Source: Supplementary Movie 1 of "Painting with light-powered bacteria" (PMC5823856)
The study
The authors use smooth-swimming Escherichia coli carrying proteorhodopsin, a green-light-driven proton pump that can power the flagellar motors when oxygen is absent. They project patterned green light onto sealed suspensions and study how the cells respond. The strain is not named for this movie; it is probably AD10, which also lacks the unc (ATP synthase) gene cluster.

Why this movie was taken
It records the first 40 s after a light pattern is switched on over a uniform field of cells that were stationary because their oxygen had run out. The mask is positive: bright letters 'UoE' on a dark surround, with features 90 µm wide. Cells are in nutrient-free buffer in a 20 µm-high chamber. Single panel, phase contrast, 10× objective; single cells appear dark, often with a lighter halo. There is no fluorescent marker. Imaging uses red light, which does not activate the pump. The clock at top left is in seconds; frames are 0.5 s apart, played at 5× real speed. One pixel is 1.4 µm; no scale bar.

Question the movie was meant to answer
Does the distribution of cells change after the light pattern is switched on, and if so where and how soon?

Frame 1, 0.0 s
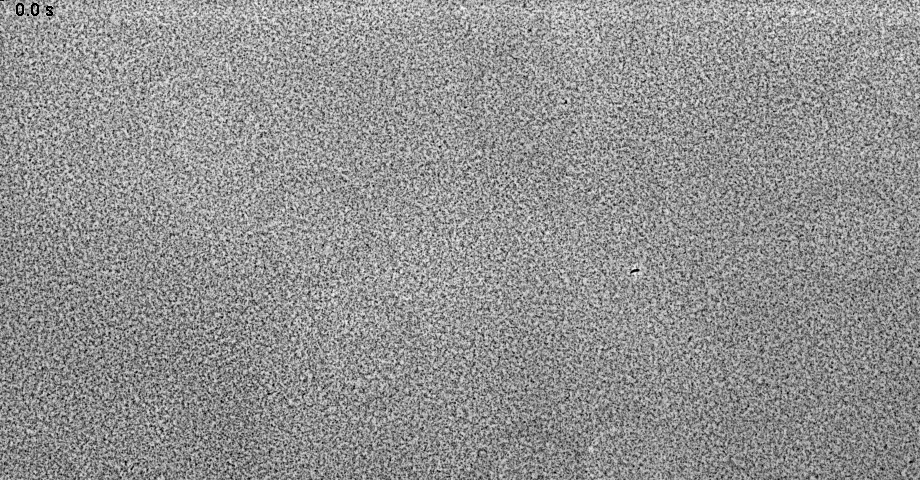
The system is a dense, sealed suspension of E. coli, each cell driven by flagella whose rotary motors run on protons flowing back into the cell down the proton motive force (PMF). Respiration normally maintains that force, but these cells have used up their oxygen and the buffer offers no nutrients to ferment. Proteorhodopsin in the inner membrane gives them one substitute: under green light it pumps protons out and can restart the motors. If this is the unc-deleted strain, ATP synthase can neither drain the PMF nor sustain it by hydrolysing ATP, so swimming should follow the light closely. Smooth swimmers scarcely tumble, so they cannot steer by the usual run-and-tumble chemotaxis.

The experiment asks whether local control of speed alone can rearrange a population. Lit cells could swim out of the letters and stall in the dark, where stationary neighbours cannot replace them.

At 0.0 s the cells fill the field as a fine, even grain, with no 'UoE' outline and only gentle, broad shading that probably reflects illumination. This is the uniform starting state. That the cells are stationary comes from the background, since one still frame cannot show motion, and any newly started motors would not yet have moved cells far.

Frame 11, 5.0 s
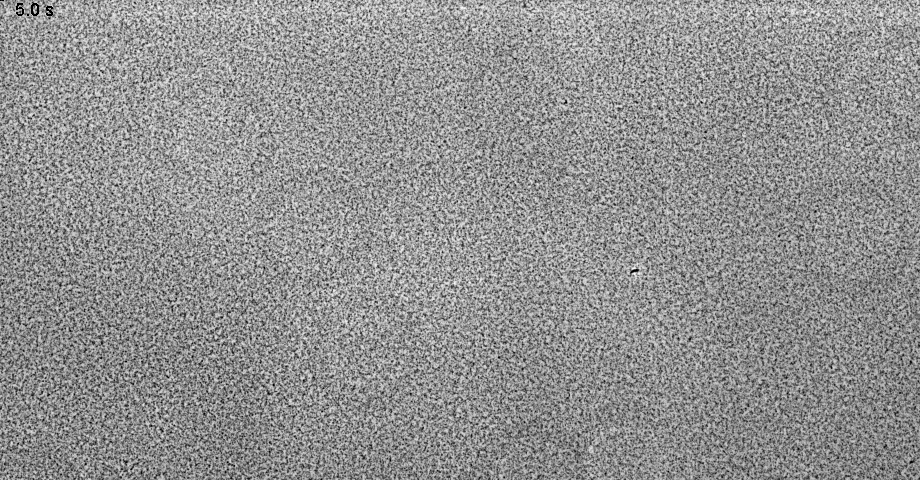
The lit cells have already begun to move, but far too slowly to redistribute the population. From about 1 to 2 s the grain inside the letters starts to rearrange, and between 3 and 5 s this motion alone traces a complete 'UoE', including the o's still centre, while the dark surround changes only at its starting rate. All parts of the letters start nearly together. Density does not yet follow: there are no thinned strokes and no build-up along their edges.

Motors therefore restart soon after the light comes on, as expected if proteorhodopsin quickly begins to recharge the membrane. Speed is what lags. The grain changes at a rate that suggests well under 1 µm/s on average, far below a typical swimming speed of about 10 µm/s, so most cells have shifted by only a cell length or two. Probably few stator units are engaged, since units exchange at the motor over seconds to minutes, although whether losing the proton motive force releases them is disputed (PMC8076557). A PMF that is still low would look the same.

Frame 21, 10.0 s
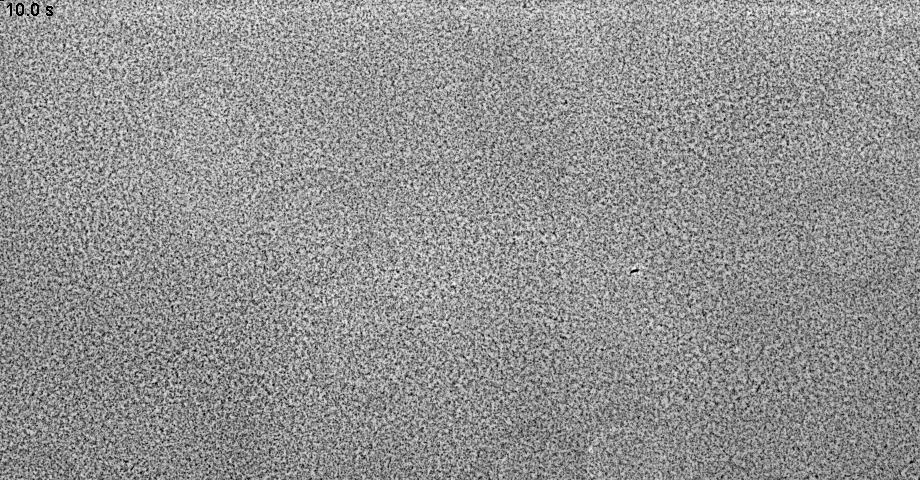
The lit cells keep speeding up while their redistribution is only just starting. By 8 to 10 s the rearranging grain fills every stroke of the 'UoE' with sharp limits and leaves the o's centre still, so motility is confined to the light. The grain inside the strokes has also become slightly coarser, first noticeable as patches near the middle of the field and toward the upper part of its right side, while the dark grain is unchanged.

From about 8 s the borders, taken all together, darken very slightly, which is probably the first trace of one-way loss: cells swim out in random directions, lose their proton supply in the dark and stall just past the boundary. It is too faint to see along any single edge. Edges should change first, because cells deep inside a stroke have farther to go. The grain suggests typical speeds still below about 1 µm/s, so only cells within a few micrometres of an edge could have left, which explains the weak change and fits gradual motor recovery. Altered cell height or orientation as motors restart could also coarsen the grain.

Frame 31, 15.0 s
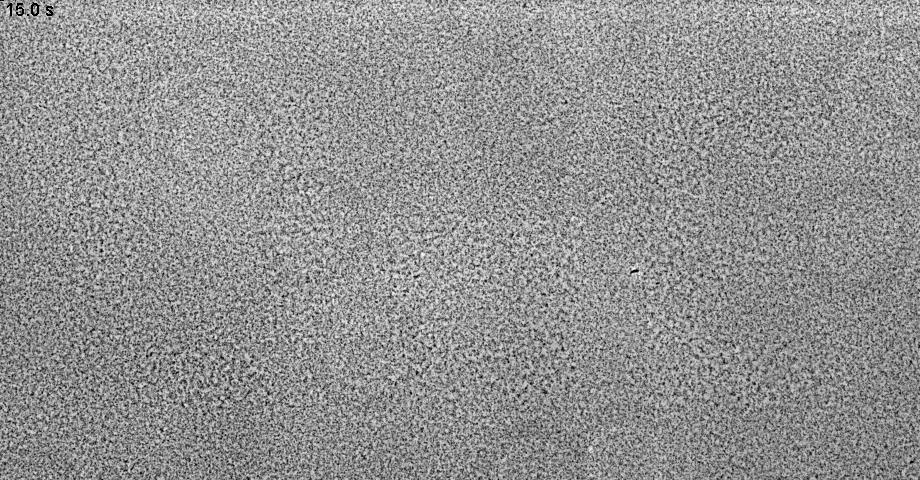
The swimming cells are now changing the texture of the letters themselves. By 15 s the grain has become coarser in patches that hint at 'UoE': the base of the U and part of its right arm, a broad patch around the o, and parts of the E. The clearest patch, the U's base, is about one 90 µm stroke wide, so the coarse grain marks lit strokes, not cells gathered at edges.

The powered cells are probably packing less evenly: dark cells and clear gaps both stand out more, and the coarsening is strongest at scales of several cell lengths. A change in cell height or orientation could look similar. The motion speeds up steadily with no sudden step, which fits progressive motor recovery better than an abrupt restart.

Loss across the borders is under way but weak. Averaged over all edges, a thin darker line now lies along the boundary with a slightly clearer strip inside it, although by eye I cannot yet see a clear pile-up beside any one stroke.

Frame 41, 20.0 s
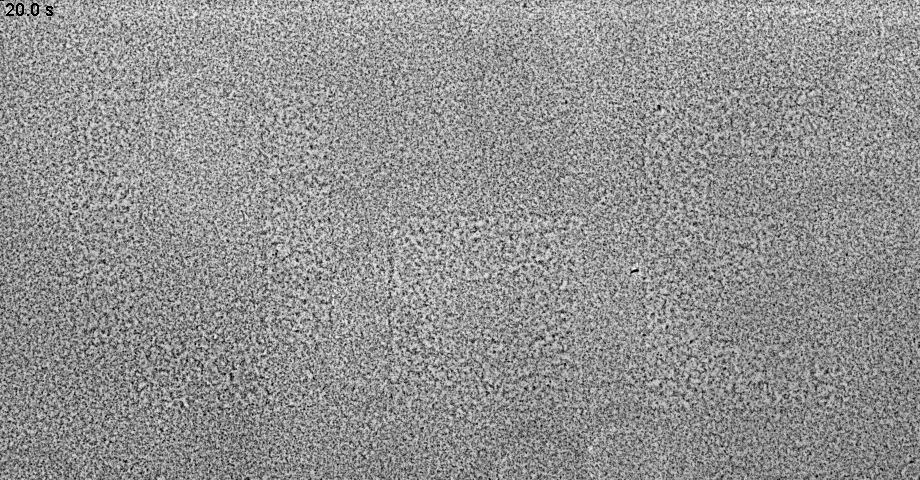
Powered cells are now leaving the lit strokes and stalling at their borders, so the pattern is becoming a map of where cells can swim. By 20 s both arms and the base of the U, the square block of the o, and the spine and parts of the bars of the E can be picked out by coarser grain with wider clear gaps. Outside, the cells remain finely and evenly packed.

The strongest evidence is a set of thin, dark lines of cells, clear from about 17 to 18.5 s along the top and left side of the o and the left end of the U's base, with weaker ones along the E's top bar and spine. A change in cell height or tilt would not easily make narrow lines at borders, so this favours real transport.

The lines are about 5 µm wide. With cells now moving at roughly 1 to 1.5 µm/s, they must stop within a few seconds of entering the dark. In other work AD10 stops in well under a second, whereas its parent with ATP synthase takes many minutes (PMC6534614). Thinning inside is still modest, and the o's dark centre is barely resolved.

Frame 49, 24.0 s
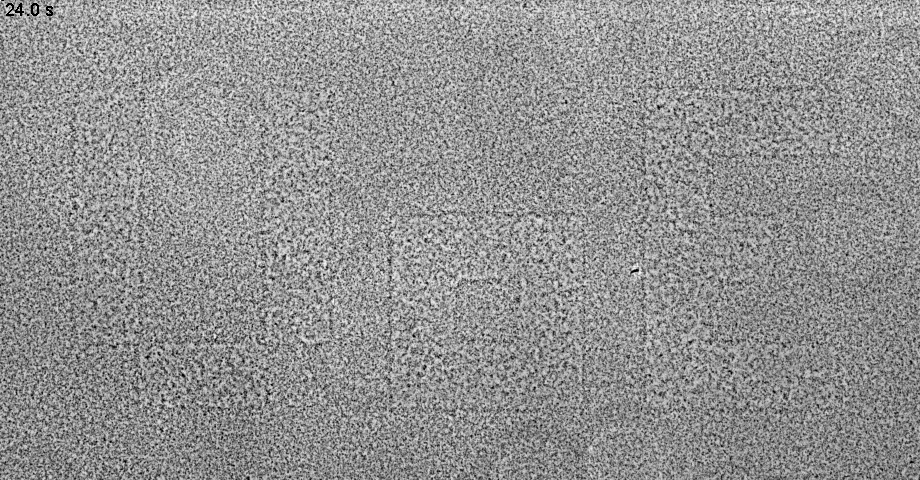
Powered cells are now stalling along most letter borders, so the dark regions are trapping swimmers on every side of a stroke. By 24 s the lines on the o's top and left have strengthened, and its base and right side carry comparable, slightly weaker ones. Similar fine lines run along the upper edge of the U's base and the left of the E's spine.

The o's unlit centre is now partly resolved: a line at its upper edge is visible by 21.5 s and lengthens by 23.5 s, with finer, denser grain below. Cells at inner as well as outer edges fit swimming in random directions, with light setting only where they can move. A flow across the chamber would favour one side, and the stationary cells in the dark show no drift.

The lines remain only about 5 µm wide, supporting prompt loss of PMF and motor torque in the dark. Cells inside the strokes still look only modestly thinned, because at 1 to 2 µm/s only those near an edge can yet have escaped.

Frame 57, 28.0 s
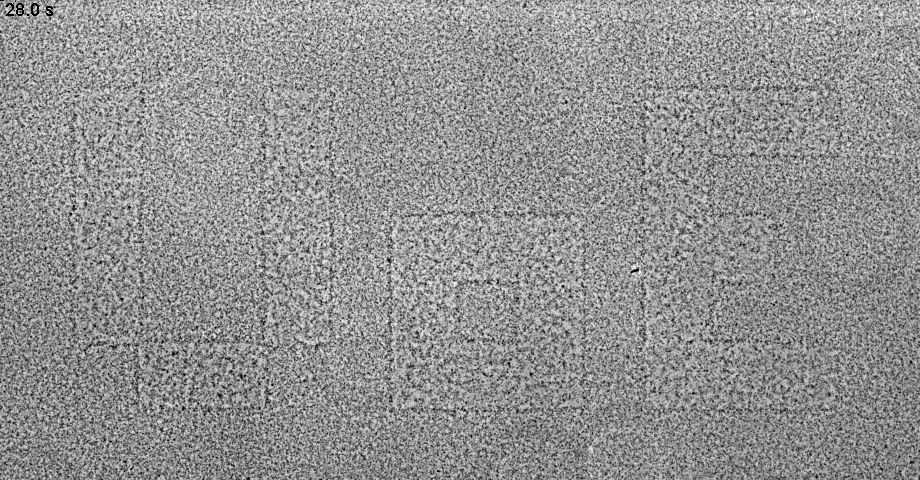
Powered cells are now leaving the strokes across almost every edge, and the lines of stalled cells have joined into a nearly complete 'UoE'. Between 24 and 28 s, lines of dark cells strengthened along both sides of the U's arms, around its base, and along the E's spine and bars, including parts of the dark notches between bars. The o's unlit centre now has a sharper line above it and along its sides, with a fainter one below.

The lines have become darker and more continuous rather than wider, and they stay in place, so successive arrivals are stalling in the same band, about 5 µm across. Swimming is still gathering speed, to roughly 1.5 to 2 µm/s, so this width shows that cells stop within a few seconds but cannot show how much sooner. Even so, it fits PMF collapse without pumping and not a cell that coasts for minutes.

Clear gaps inside the strokes suggest continuing loss, but many cells remain, and brightness alone cannot give their density.

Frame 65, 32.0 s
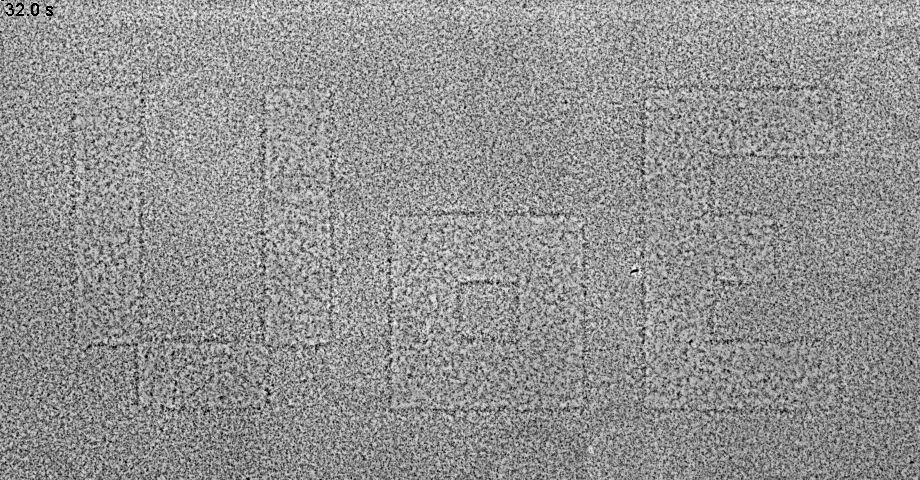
Powered cells are still leaving the strokes and stalling at the same boundaries, so transport is filling in the existing outline. Between 28 and 32 s the lines of cells gain contrast along the o's right side, the dark side of the U's left arm, the free end of the E's top bar and the edges between its bars. The square around the o's unlit centre is also easier to trace, including its base, while the end of the E's lowest bar remains faint.

The outline strengthens gradually, as expected if swimmers keep arriving and few of those trapped regain power. The outer limit of the lines advances into the dark by less than 1 µm, and the dark grain keeps most of its fine pattern over 10 s, so stalled cells barely diffuse.

A clearer strip lies just inside most borders, including the o's upper edge. The phase halo of the packed line contributes, but the strip is about twice as strong on the lit side as on the dark side, which favours some local depletion where cells have the shortest way out.

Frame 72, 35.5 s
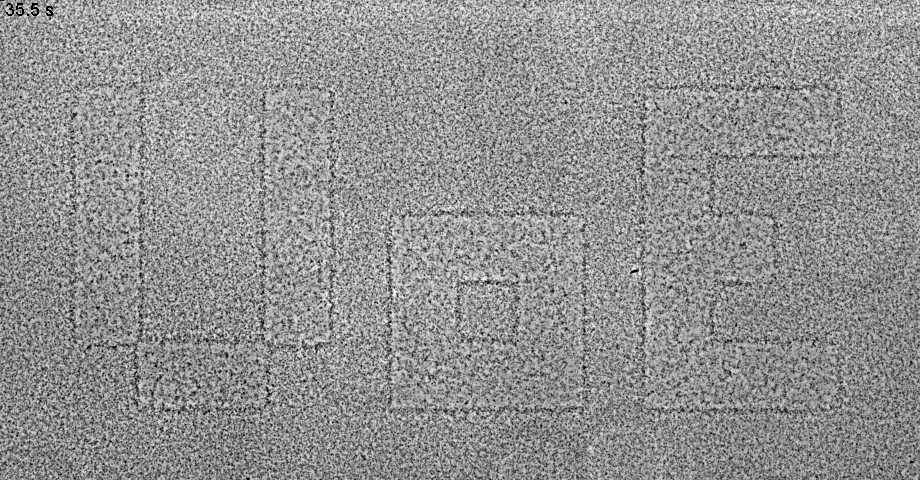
Powered cells are still draining into the same boundary traps, so the outline keeps filling in. By 35.5 s the lines of stalled cells are more continuous along the U's right arm, around the o's unlit centre and between the E's bars, and the end of the E's lowest bar is now faintly marked. They remain about 5 µm wide, and the dark surround keeps its fine grain.

Inside the strokes, particularly the U's right arm and the o, cells look smaller and more separate against smoother background, and grain contrast has dropped steadily since 28 s in the strokes but not in the dark. This is consistent with further thinning, although changes in cell height or blur from faster swimming could contribute.

Incomplete emptying is mainly explained by speed. The changing grain suggests cells average only about 2 µm/s, so crossing a 90 µm stroke would take roughly 45 s even in a straight line. Cells that never move are probably a minority, because within 10 s the grain inside the strokes is almost wholly replaced while the dark grain mostly persists. Incoming swimmers cannot explain it, since the dark neighbours lack power.

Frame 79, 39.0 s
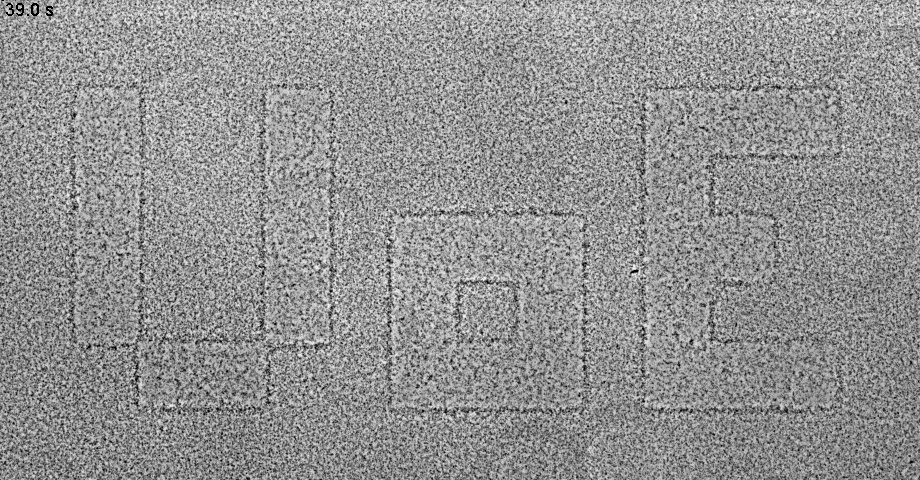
Powered cells are still leaving the strokes and being trapped at their borders, and by 39 s the dark square inside the o is enclosed on all four sides, with its base still the weakest. The lines around the notches between the E's bars and beside the U's arms have also gained contrast, while the ends of the E's lower bars stay faint. Grain contrast inside the strokes has slipped a little further, which fits continued thinning, although faster swimming or a change in height could also soften it.

The lines are still only about 5 µm wide, two or three cell lengths, but their outer limit now lies some 2 µm farther into the dark than at 20 s. Cells may coast slightly farther as they speed up, or arrivals may stack against those already stalled. If ATP synthase were present, it could run in reverse on stored ATP and keep the PMF up in the dark; in other work deleting it cuts the stopping time from many minutes to well under a second (PMC6534614). The sharp borders therefore fit an unc-deleted strain.

The movie's answer is yes: cells redistribute, with borders clear near 18.5 s after a faint start around 8 s, but the letters are far from empty.

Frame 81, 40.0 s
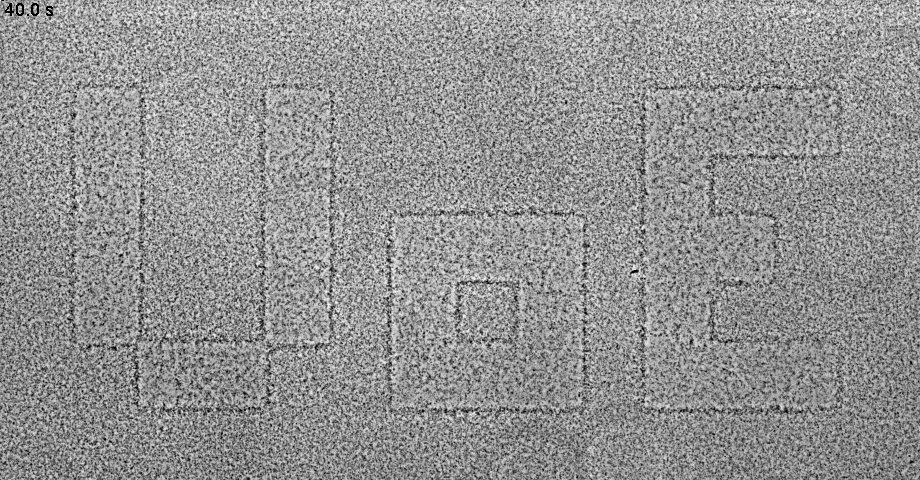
The borders do not visibly change over this last second, so the traps persist while any net loss of cells is too small to see. The lines of stalled cells keep their fine detail from 39 to 40 s, including small irregularities along the o's left border, whereas much of the grain inside the strokes rearranges between frames. That contrast fits unpowered cells held outside and swimmers still moving within.

Cells remain plentiful inside the strokes, and in the U's left arm dark cells cover nearly the same area as a second earlier. The gradual softening of the grain over the previous ten seconds is therefore not reversed, and slow thinning remains its likely cause.

By 40 s the projected pattern is recorded mainly as narrow borders, which is an early stage of one-way loss. The cells still inside could continue to drain, but the movie ends before showing that. The narrow borders suit an unc-deleted strain but cannot identify it without a comparison strain that keeps ATP synthase.

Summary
These E. coli swim only while proton motive force (PMF) drives their flagellar motors. Without oxygen or nutrients, green-lit proteorhodopsin is their usable proton pump, so the projected letters define where cells can move. At 0 s the population is uniform and still. Within 1 to 2 s cells in all lit strokes begin to move, and by 3 to 5 s their motion alone traces 'UoE', but they start slowly and speed up throughout, to roughly 2 µm/s by the end. Density follows later. The grain inside the letters coarsens from about 8.5 s and is patchy by 15 s. Cells begin to collect faintly at the borders from about 8 s, thin lines are clear on several edges by about 18.5 s, they nearly complete 'UoE' by 28 s, and by 39 s they enclose the o's unlit centre. The likely process is one-way loss: swimmers cross out of the light, lose PMF and stall within a few micrometres, while unpowered neighbours cannot replace them. At 40 s the grain inside still rearranges and many cells remain, so emptying is at an early stage.

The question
Yes, the distribution changes, and the movie answers where and how soon clearly for the borders but only partly for the letter interiors. Motion in the light precedes any redistribution by several seconds. Accumulation is detectable over all borders together from about 8 s, convincing on single edges near 18.5 s, and forms a sharp outline at 35.5 and 40 s, on both outer and inner edges. Depletion inside is likely: a clearer strip lies just inside the borders and the grain softens after about 20 s, but cell density was not measured. At about 2 µm/s a 90 µm stroke takes some 45 s to cross, so incomplete emptying is expected. The dark surround shows no visible change and no drift. In the companion movie where the light is inverted, new lines form just inside the letters, now the dark side, which supports trapping by darkness.

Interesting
First, motion starts almost at once, but speed climbs gradually for 40 s without a clear jump. Gradual return of stator units to the motors could cause this; slow PMF recovery is an alternative. In other work AD10 cells stopped by lack of oxygen were lit for about 20 min to reach full speed (PMC6534614). Confidence is high that swimming starts slowly, low on cause. Track single cells at low density, or tethered motors, looking for stepwise speed increases, alongside a PMF indicator.

Second, the border lines mainly darken, staying near 5 µm wide, but their outer limit moves about 2 µm into the dark between 20 and 39 s. Faster swimmers may coast slightly farther, or stalled cells may block later arrivals. Confidence is high that cells are trapped, low on which effect moves the line. Compare line position across cell densities, light intensities and in a strain retaining ATP synthase.

Third, the grain inside the letters coarsens until roughly 15 to 20 s and then softens, although motion begins nearly together in every stroke. Slow swimmers may first pack unevenly or shift in height, then thin out. Confidence is low, because focus and blur also affect grain; the faint end of the E's lowest bar likewise probably reflects low contrast there, since its cells move as much as others. Image at several heights and count cells in fluorescence.

